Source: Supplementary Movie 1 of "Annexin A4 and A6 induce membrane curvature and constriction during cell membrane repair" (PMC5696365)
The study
The authors injure the plasma membrane of cultured human cancer cells and test what annexin A4 (ANXA4) and annexin A6, proteins that bind calcium and phospholipids, do afterwards. They also use artificial membranes.

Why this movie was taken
To compare normal and mutant ANXA4 in living cells given a large wound. The cells are MCF7 human breast carcinoma cells whose own ANXA4 gene was disrupted by CRISPR/Cas9. Red is ANXA4 tagged with red fluorescent protein; it shows where the protein is, and there is no separate membrane marker. Two clips play one after the other: first wild type (label "ANXA4 wt"), then a mutant designed not to form trimers (label "ANXA4 TrimMut"). A UV laser (355 nm) is shot through the cell. Views are 3D confocal renderings with a perspective grid, 1 unit = 12.3 µm. A clock is printed at top right; it probably restarts for the second clip. The methods give one image every 4–10 s.

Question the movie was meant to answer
Where is ANXA4 before and after a laser wound, does the wound area change over time, and does the trimer mutant differ from wild type?

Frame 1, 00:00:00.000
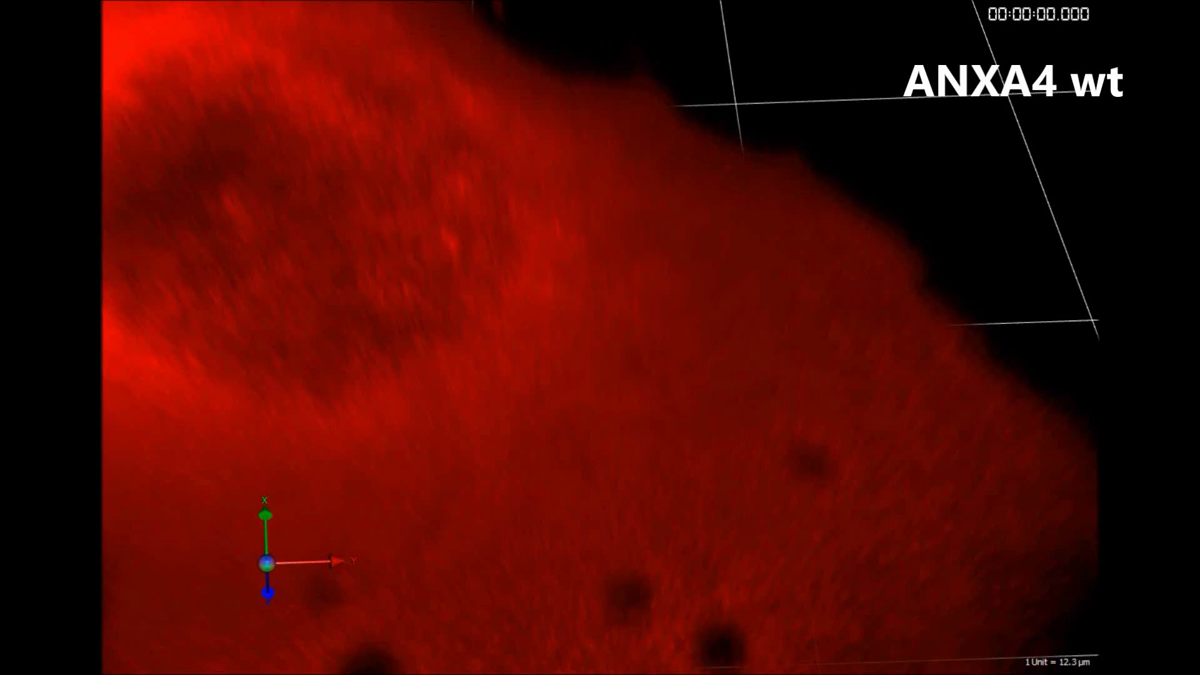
This MCF7 carcinoma cell lacks its own ANXA4 and carries a red-tagged wild-type copy instead, so the signal reports where that protein is. ANXA4 is a calcium sensor. In other work, resting cytosolic calcium (about 100 nM) leaves it largely soluble, while a membrane tear lets in millimolar extracellular calcium, which bridges annexin to anionic phospholipids on the cytoplasmic face of the membrane. There ANXA4 can assemble into trimers and two-dimensional arrays, and purified annexins can bend membrane. The laser will test whether ANXA4 moves to a wound and whether the wound area changes, and the second clip will ask whether trimer formation matters.

For now the cell looks uninjured and at low calcium. ANXA4 fills the cytoplasm diffusely out to the thin margin, with no bright rim along the cell edge, as expected if little is membrane-bound. The large, rounded, dimmer region is probably the nucleus, which holds less ANXA4 than the cytoplasm around it; the brighter surround probably reflects thicker cytoplasm there. The small round voids near the periphery are probably vacuoles or lipid droplets that exclude the protein. They have no ANXA4 rim, so nothing marks them as wounds, although without a membrane marker their identity stays open.

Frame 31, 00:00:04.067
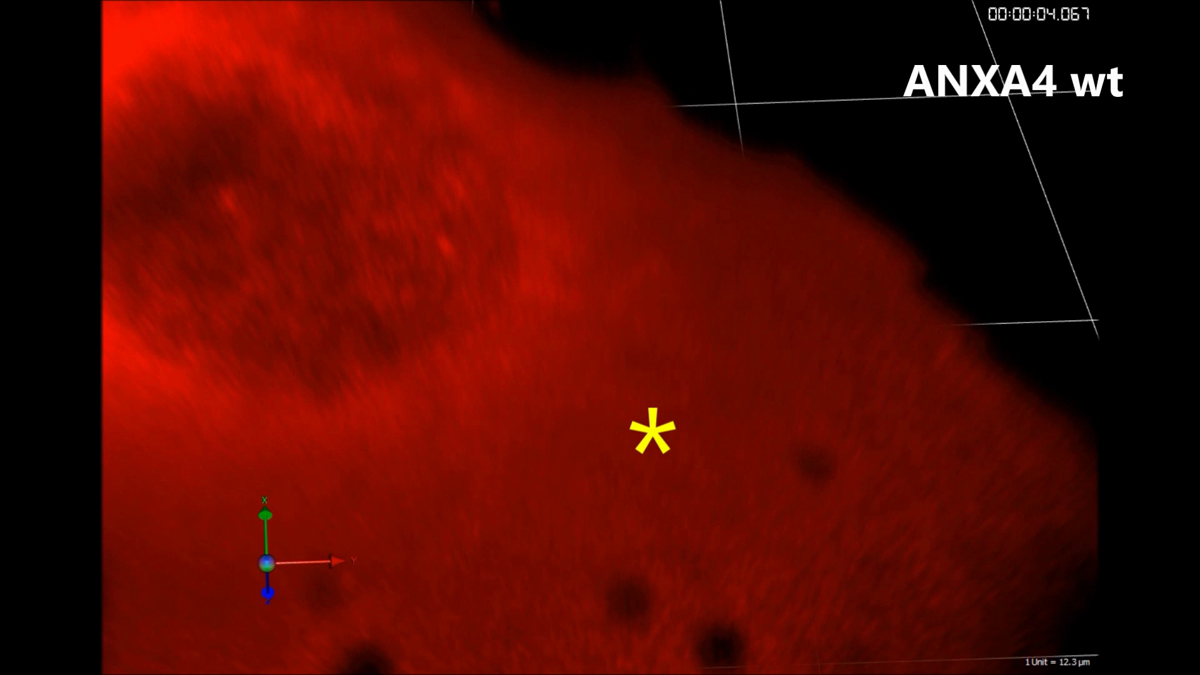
The cell still behaves as if its plasma membrane were intact: over these four seconds ANXA4 stays diffuse, with no hole, no bright patch and no rim along the margin. The asterisk added by the authors probably marks where the laser will be aimed, in the cytoplasm between the nucleus and the free edge. The protein at that site looks the same as its surroundings. In other injured cells, calcium entering through a tear pulls annexins onto membrane within seconds, so the even signal suggests calcium has not yet risen enough here, although nothing in the movie reports calcium directly.

The peripheral voids hold their size and position and still have no ANXA4 rim, which fits stable vacuoles or droplets rather than wounds. Small brightness shifts over the nucleus are no more than flicker, so this interval serves as the uninjured baseline for judging any later recruitment.

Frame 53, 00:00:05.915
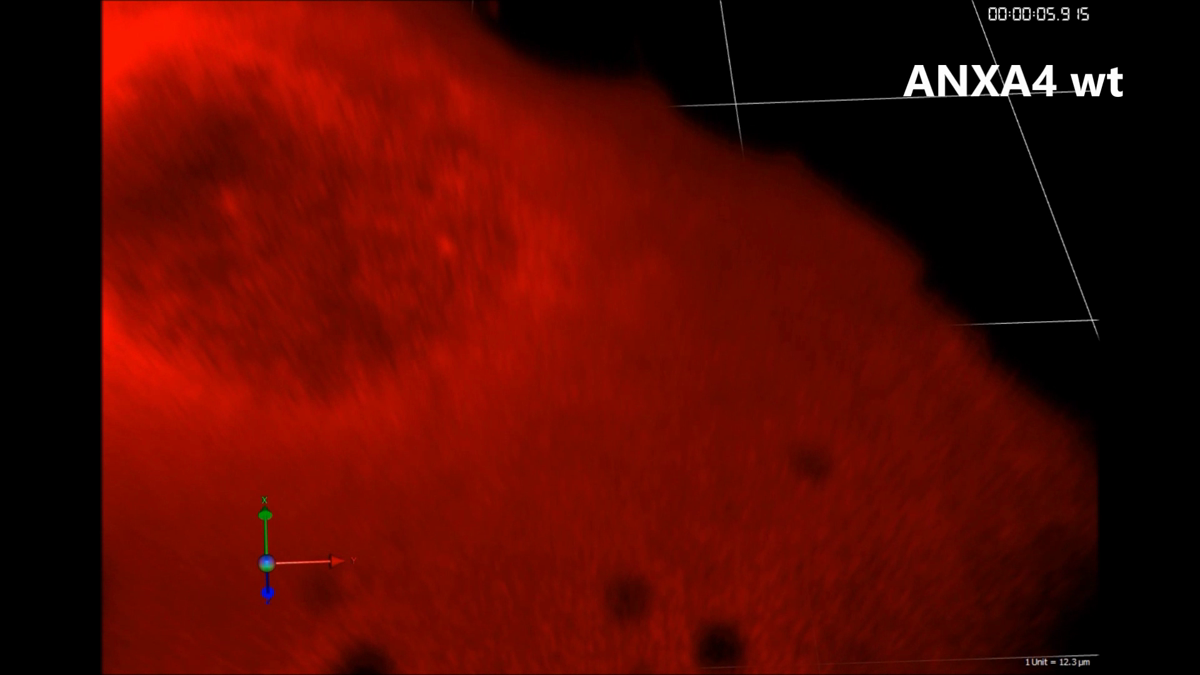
The cell shows no injury response yet. With the authors' asterisk gone, the cytoplasm at the presumed target is exposed, and ANXA4 there is as even as in its surroundings, with no gap where cytoplasm has been lost and no accumulation on membrane. Either the laser has not yet fired, or it has fired too recently for calcium entry and annexin binding to show; this signal alone cannot separate the two. The margin still lacks a rim and the peripheral voids remain unrimmed, so ANXA4 is probably still mostly soluble across the whole cell.

The fine mottling over the nucleus shifts slightly, no more than flicker, but a few small bright puncta there persist in place. They may be ANXA4 on perinuclear membranes above or below the nucleus, or within it, and because they predate any visible wound they should not be counted later as recruitment.

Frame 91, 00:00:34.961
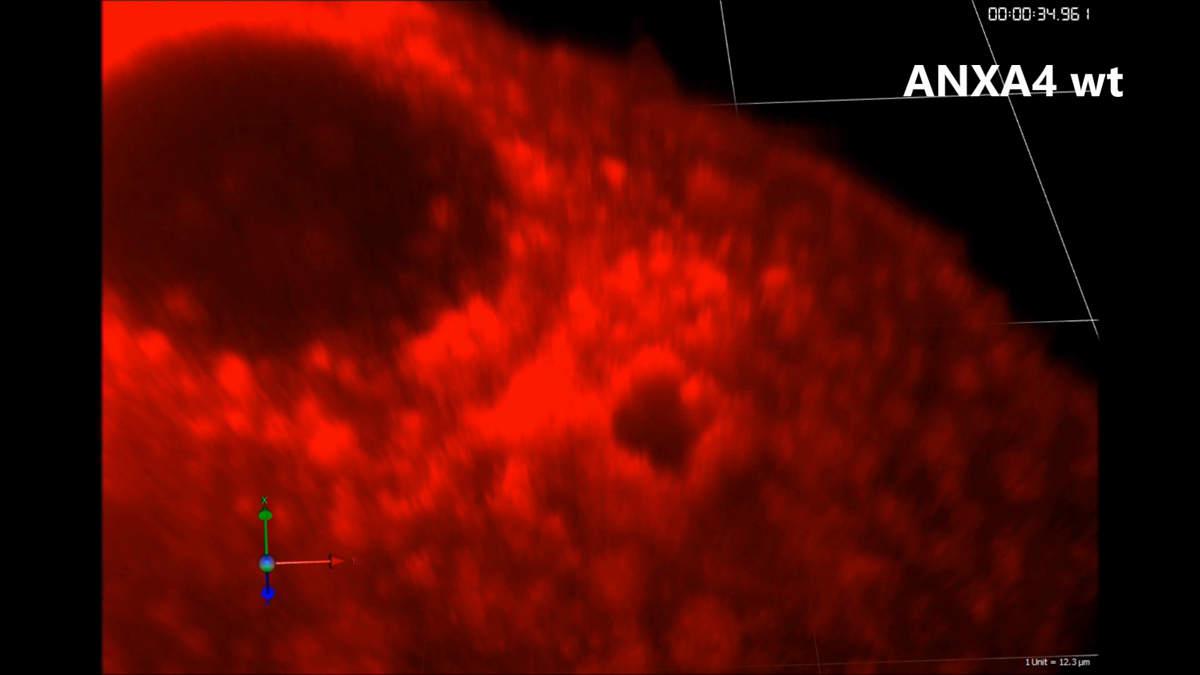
The cell now has a wound, and ANXA4 has shifted from an even cytosolic pool to a clumped, probably membrane-bound one. The redistribution falls in the 25 s clock gap, so its onset and speed are not resolved. By 30.6 s a dark slit has opened between nucleus and free edge, near the marked target, and ANXA4 forms puncta across the cytoplasm. Several peripheral voids are gone, with bright discs or rings close to where they lay, as expected if calcium has spread far from the tear and docked ANXA4 onto vacuole surfaces and other internal membranes. The nucleus loses over 40% of its displayed brightness while the cytoplasm around it brightens, consistent with soluble ANXA4 being drawn out.

By 35 s ANXA4 has concentrated into a dense patch on the wound's nuclear side, with a brighter partial rim around a rounder gap about 3 µm wide. The gap has also shifted about 1 µm, and the nucleus shows a fuller outline, so part of this abrupt change is probably a new depth or a shifting cell rather than remodelling of the edge. ANXA4 may be binding torn membrane or arriving on vesicles gathered there; without a membrane marker these look alike.

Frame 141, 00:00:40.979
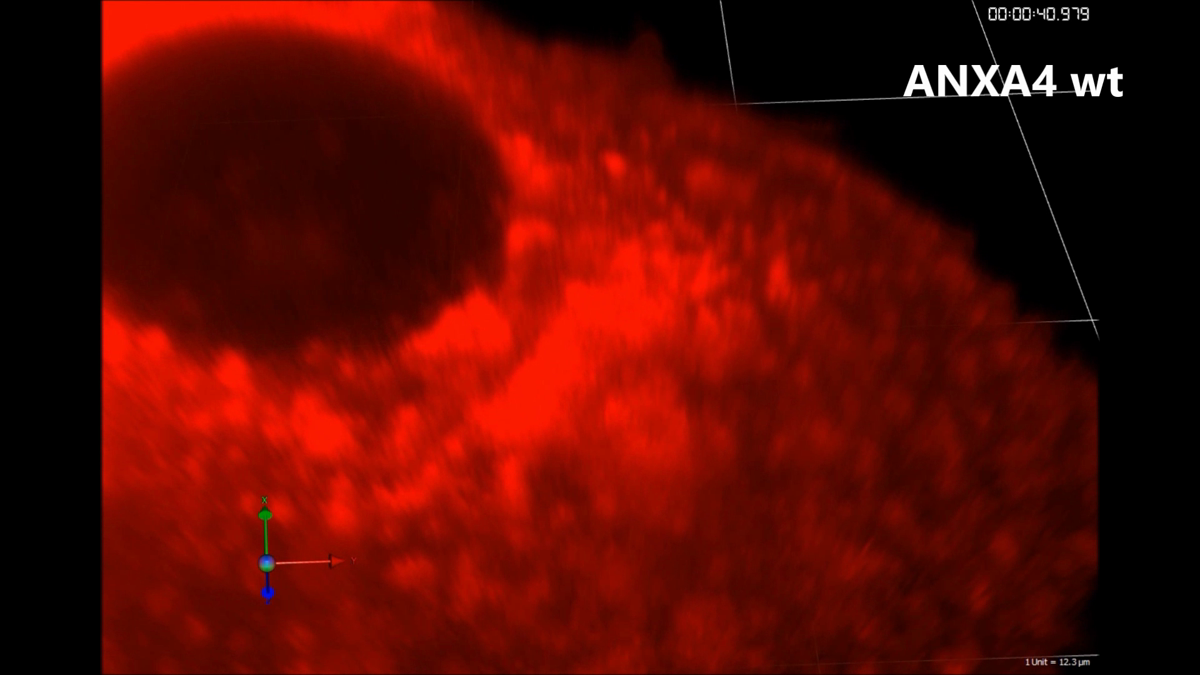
The wound gap now closes, over about six seconds. Its area is already down by about a third at 37.0 s (from roughly 8 to 5 µm²); at 39.3 s only a small pit under 2 µm wide remains inside an ANXA4 ring, and by 41.0 s ANXA4 signal fills it. The brightest part of the rim moves inward, from about 2 µm to about 1 µm from the gap's centre, which fits torn edges being drawn together. In artificial membranes ANXA4 trimers curve free edges and ANXA6 constricts them [PMC7226303]; untagged ANXA6 may do that here, but vesicles or cytoplasm filling the gap could look similar. Loss of the gap does not prove the membrane is sealed, since calcium entry is not measured.

The dense patch beside the wound extends into a band along its nuclear side, so ANXA4 is still accumulating or being gathered there rather than dispersing. The nucleus sharpens and the puncta over it vanish between 37.0 and 39.3 s, just as the gap shrinks; a small shift in depth could therefore exaggerate the speed of closure.

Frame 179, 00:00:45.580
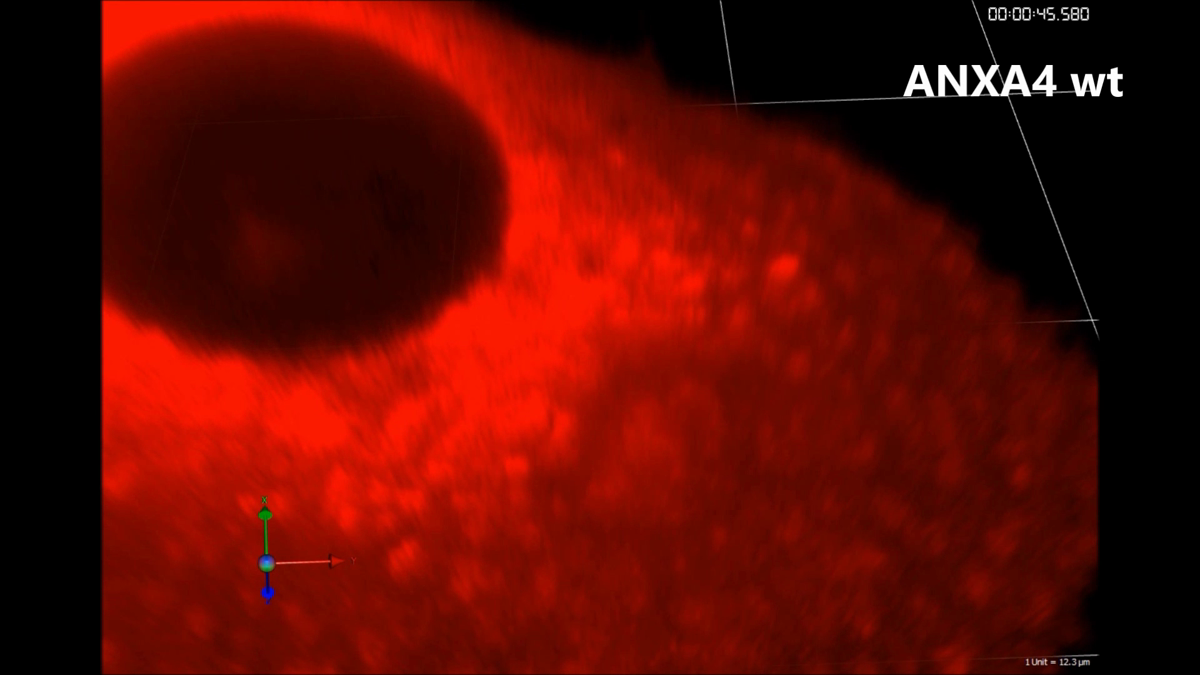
The wound stays closed, and the ANXA4 around it becomes somewhat smoother. Most of this happens by 43.6 s, but the loss of clumping is modest, roughly a tenth to a fifth. No gap reopens: a dimmer area with a faintly brighter centre replaces the ANXA4 ring, so the focused rim did not outlast closure. The dense band merges with the perinuclear clumps into a nearly continuous bright region between nucleus and wound, and puncta toward the free edge become finer and fainter.

If the membrane has resealed, pumps could be lowering calcium and letting some ANXA4 unbind, which would blur clumps this way. Two things argue for caution. Many puncta persist, and the nucleus darkens by a further eighth while the region around it brightens, so ANXA4 is moving away from its uninjured distribution, not back toward it. ANXA4-coated membranes could instead be packing together around the nucleus. The nuclear outline also turns crisp by 43.6 s, so the view may have shifted to a slightly different depth.

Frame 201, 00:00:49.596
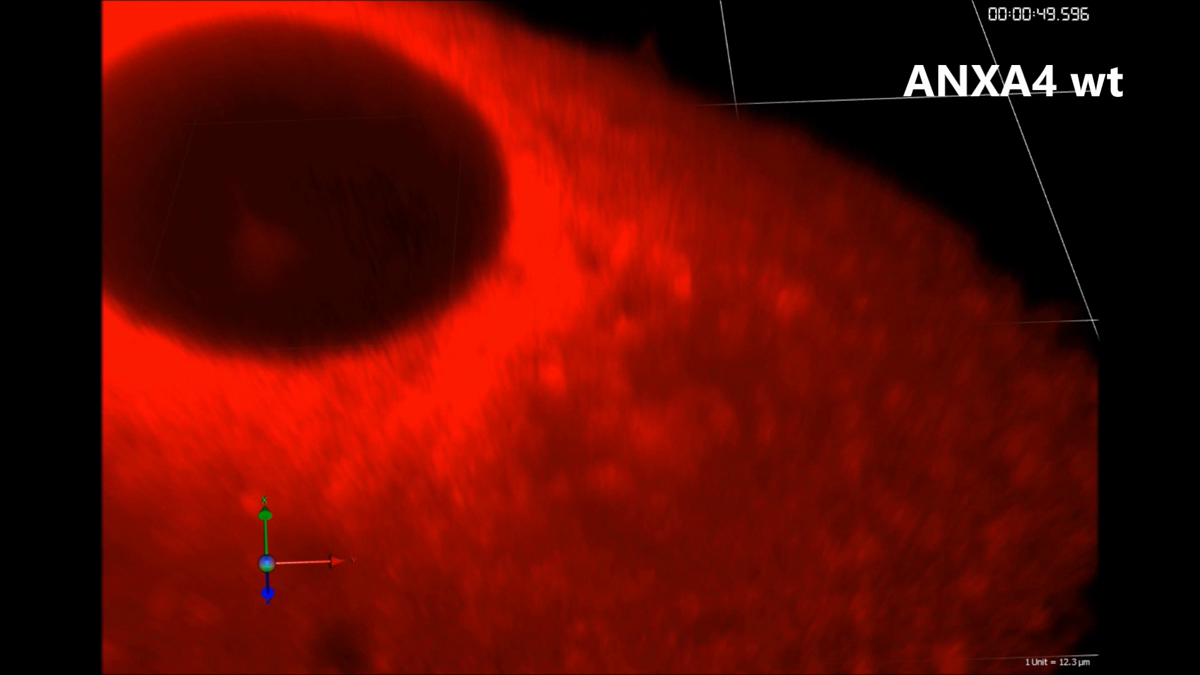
The wound stays closed while ANXA4 loses much of its clumped pattern, mostly by 47.8 s with only slight smoothing afterwards. The coarse puncta on the nuclear side of the wound largely disappear, leaving a smooth bright zone hugging the nucleus, and the former wound site is only patchy, with no renewed rim. This favours ANXA4 unbinding from membranes as calcium falls after resealing: its bright perinuclear zone now looks more like the uninjured cytoplasm, where thickness probably set the brightness. A dark, unrimmed spot also emerges near the cell's lower edge, close to where a void lay before injury. It is therefore probably the same vacuole becoming visible again as ANXA4 leaves its surface, and not a new tear.

Recovery is incomplete. Some clumps persist beside the wound and fine puncta remain near the free edge, so membrane-bound ANXA4 probably survives there. The nucleus also stays dark; the tagged protein may re-enter slowly, or much of it may remain bound. A change in depth could also hide puncta and reveal the void, though the nuclear outline barely changes.

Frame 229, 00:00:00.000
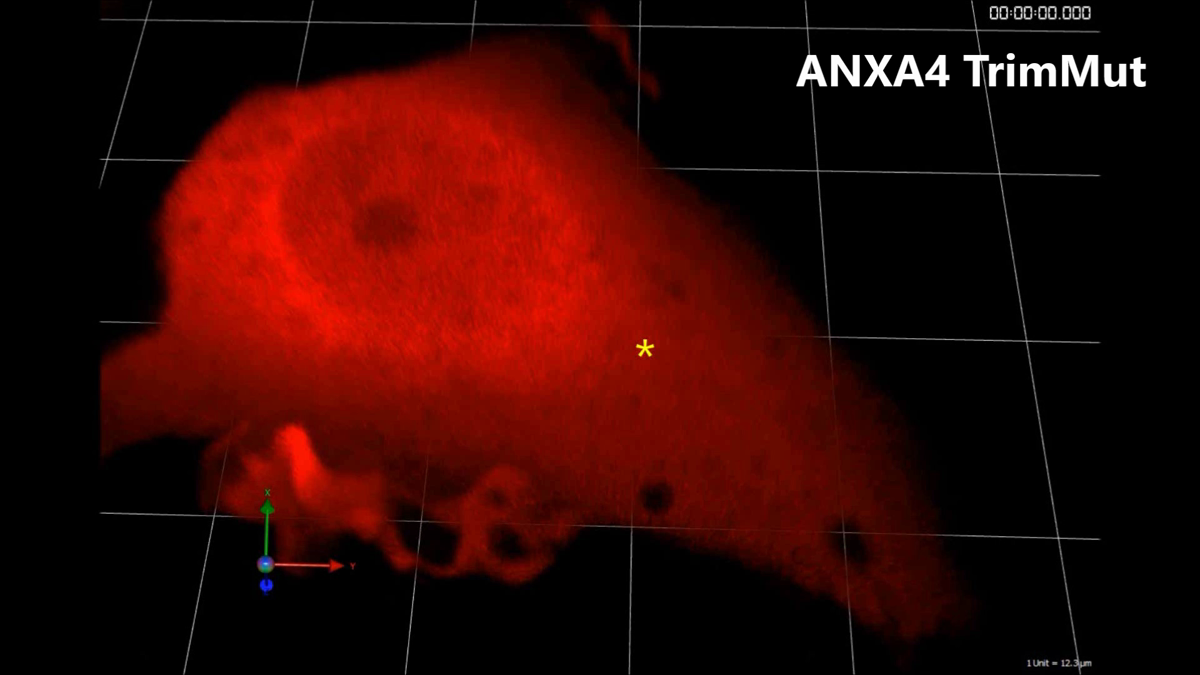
The movie now switches to another cell, so this is a new baseline, not recovery. By its last view at 51.6 s, the wild-type wound was still closed and the nearby clumps had faded further, but the nucleus remained dark, so ANXA4 had not returned to its resting distribution.

The trimer-mutant cell looks uninjured. Its ANXA4 is diffuse, with no wound gap or continuous rim, and is only modestly dimmer in the nucleus, as expected if most is soluble at low calcium. A darker spot inside the nucleus is probably a nucleolus excluding the protein. Losing trimers therefore does not visibly disturb resting localization. If the mutation spares calcium-dependent lipid binding, the mutant could still reach the wound yet fail to organize its edge.

Bright, looping folds beside the cell are probably ruffles or retracting membrane, perhaps a neighbour's; they and the unrimmed peripheral voids predate injury. The grid shows a wider view, so wound sizes must be compared in grid units.

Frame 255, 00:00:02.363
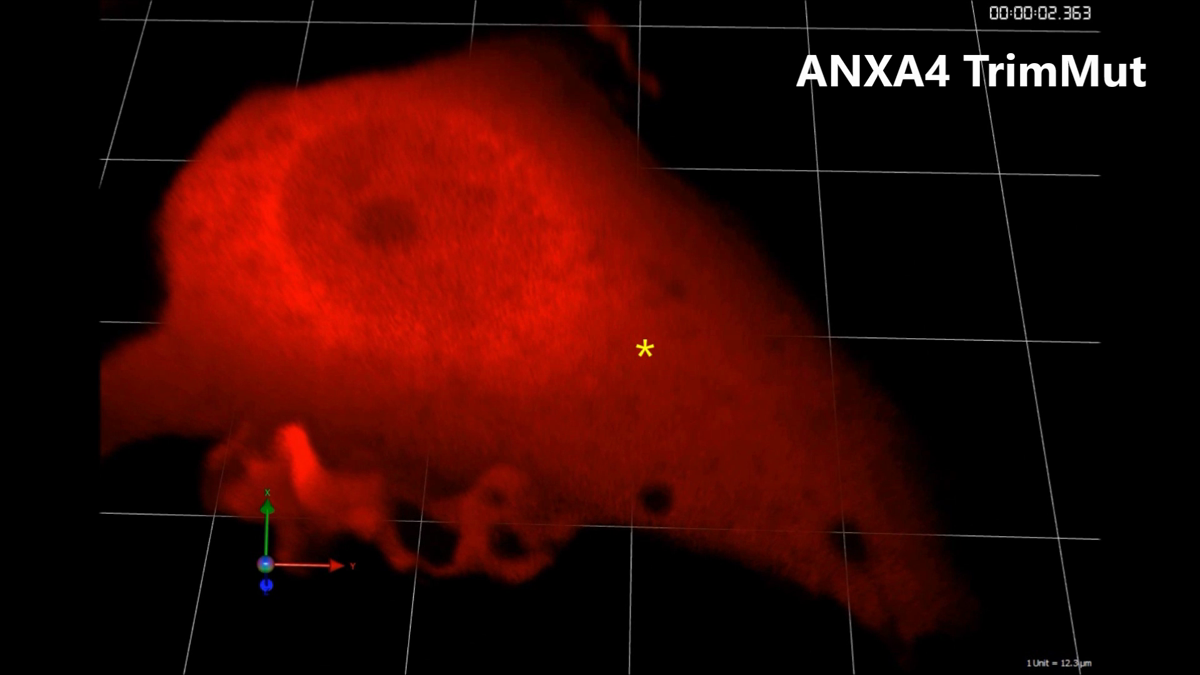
The trimer-mutant cell remains at rest over these 2.4 s. ANXA4 stays diffuse, with no gap, puncta or rim at the authors' asterisk, which probably marks the laser target in the cytoplasm between the nucleus and the tapering free edge, much as in the wild-type cell. The nucleus keeps its modest dimness and the peripheral voids stay unrimmed, so nothing suggests that calcium has entered and driven the mutant onto membranes. The slight shifts in cytoplasmic and nuclear texture are no more than flicker.

The bright folds beside the cell barely move. Ruffles in other cells typically travel micrometres per minute, so this interval is too short to tell active ruffles from static retracting membrane. Because the two clips now start from similar diffuse baselines, a later difference at the wound would be hard to blame on obviously mislocalized mutant protein, although expression level and cell shape may still differ.

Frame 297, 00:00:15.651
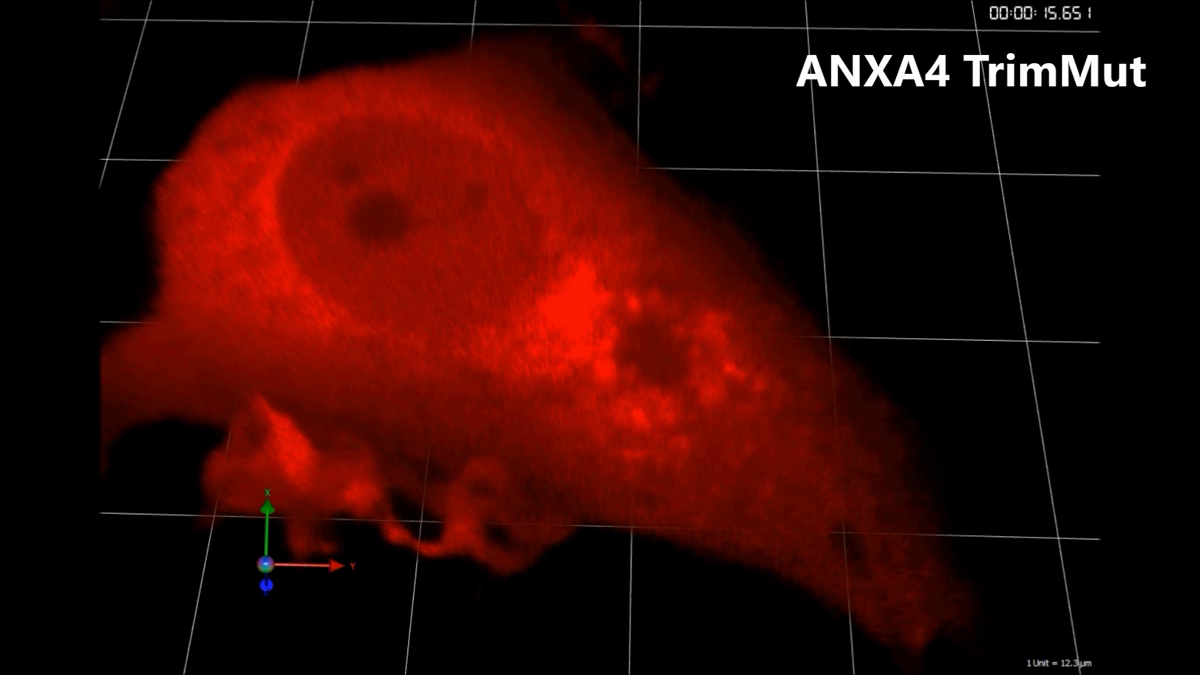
The trimer mutant still responds to injury: by 13.1 s it has left its even cytosolic pool for a dense patch on the wound's nuclear side and for puncta extending toward the tapering edge, while the nucleus has dimmed by about a sixth. A previously unrimmed void near the tip gains a ring, and another near the lower margin disappears amid the clumps, suggesting that ANXA4 has docked on their surfaces. A strand among the folds beside the cell also brightens by about half, as if that membrane bound ANXA4 too, although the folds change shape at the same time. Recruitment is therefore not visibly abolished without trimers, probably because calcium-dependent lipid binding is intact. Onset is hidden in the 10.8 s clock gap.

By 15.7 s, much of this binding has reversed. The distal puncta and the void's ring vanish into diffuse signal, the fold strand dims, and the patch shrinks, although clumps still surround the wound. Local calcium may be falling, or monomers may detach readily without a lattice. The nucleus and nucleolus stay put, arguing against a large depth shift. The gap looks rounder, roughly 4 µm wide and not smaller. The wild-type gap closed before its clumps faded, so the order may differ, but the time since each laser shot is unknown.

